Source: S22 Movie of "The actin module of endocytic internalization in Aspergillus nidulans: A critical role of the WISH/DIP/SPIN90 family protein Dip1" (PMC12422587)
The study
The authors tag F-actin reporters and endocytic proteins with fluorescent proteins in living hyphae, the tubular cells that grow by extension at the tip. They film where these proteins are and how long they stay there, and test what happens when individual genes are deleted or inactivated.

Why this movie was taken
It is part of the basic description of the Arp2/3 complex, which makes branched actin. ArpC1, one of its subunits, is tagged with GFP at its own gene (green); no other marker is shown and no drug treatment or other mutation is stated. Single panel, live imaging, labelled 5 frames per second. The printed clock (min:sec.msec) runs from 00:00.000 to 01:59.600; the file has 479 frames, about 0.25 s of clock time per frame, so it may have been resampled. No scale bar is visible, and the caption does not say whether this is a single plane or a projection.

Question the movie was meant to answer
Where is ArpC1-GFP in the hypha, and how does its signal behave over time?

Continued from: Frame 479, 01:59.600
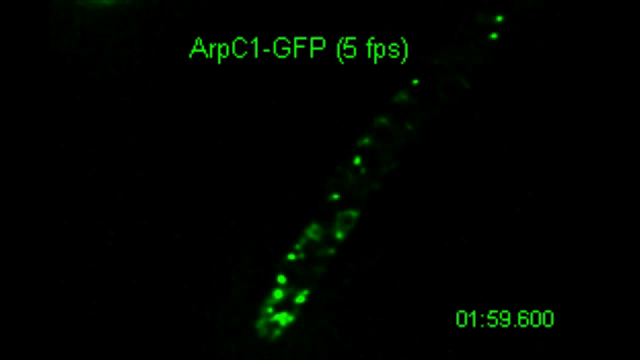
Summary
In this hypha, Arp2/3, reported by ArpC1-GFP, gathers at cortical sites that are continually replaced. In yeast and other fungi, such patches nucleate branched actin that bends membrane inward during endocytosis. From 0 to 119.6 s the densest sites form a collar near the tip, with sparser ones far behind. Many sites build over about 2-4 s, and their loss ranges from under 1 s to several seconds. Neighbours end at different times (72-78 s), so each site runs its own cycle.

Some spots also run, covering a third to nearly a whole hyphal width within about 1-1.5 s, tipward and inward (15-16 s) or away from the tip (67.5-69 s, 108-109.6 s).

The collar's contents keep rearranging: arcs form and break up (22-30 s, 62-71 s), and a wedge (46 s) resolves into spots. The collar as a whole shifts forward by about two-fifths of a hyphal width, in steps (about 15-30 s and after 80 s), while sites far behind stay put. This makes slow tip growth likely.

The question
The movie answers this partly. Location is clear: ArpC1 concentrates in a collar behind the tip and forms discrete, mostly flank-associated patches further back. The front is not consistently empty; spots lie there at 51.4 s, while 78.0 s shows mostly haze. Behaviour is clear in kind: patches appear, sometimes move, and disappear independently while the collar persists.

Lifetimes vary widely. Bright sites behind the collar that both began and ended during the movie lasted a median of about 13 s (middle half about 5-25 s), close to the usual range. One flank patch lasted about 16 s (42-59 s), but an isolated distant site stayed nearly constant for about 40 s (from 78-80 s to the end). Crossing neighbours, focus changes and resampling add uncertainty. The movie cannot show internalization, actin itself or the exact apex.

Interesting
1. The collar probably follows a slowly growing tip. In other *A. nidulans* hyphae the collar and the apical membrane domain move forward together as the tip grows (PMC5880334). Individual collar sites show no common forward drift, so new sites probably form forward as older ones end. Confidence is moderate. Test: add a wall or membrane marker and film for longer.

2. The runs may be endocytic vesicles that still carry their actin coat. In yeast, irregular patch movement follows the inferred release of the vesicle (PMC6908435). Confidence is low to moderate, since sliding along the cortex is possible. Test: film ArpC1 with an endocytosed membrane dye in fast z-stacks.

3. Some cortex may be reused. One flank place held a patch at about 29-36 s and again at 42-59 s. Runs can mimic this: a spot arriving by 69 s settled beside a fading site. Confidence is low. Test: TIRF with an early coat marker, comparing repeats with randomly placed sites.

4. Faint rings and arcs recur (25.6 and 51.4 s, and two behind the collar at 119.6 s). Several earlier ones resolved into spots, favouring clustered cortical patches, but one of the last two grew from signal lasting nearly 20 s, so an actin-coated compartment remains possible. Test: z-stacks with a membrane dye and endosome marker.

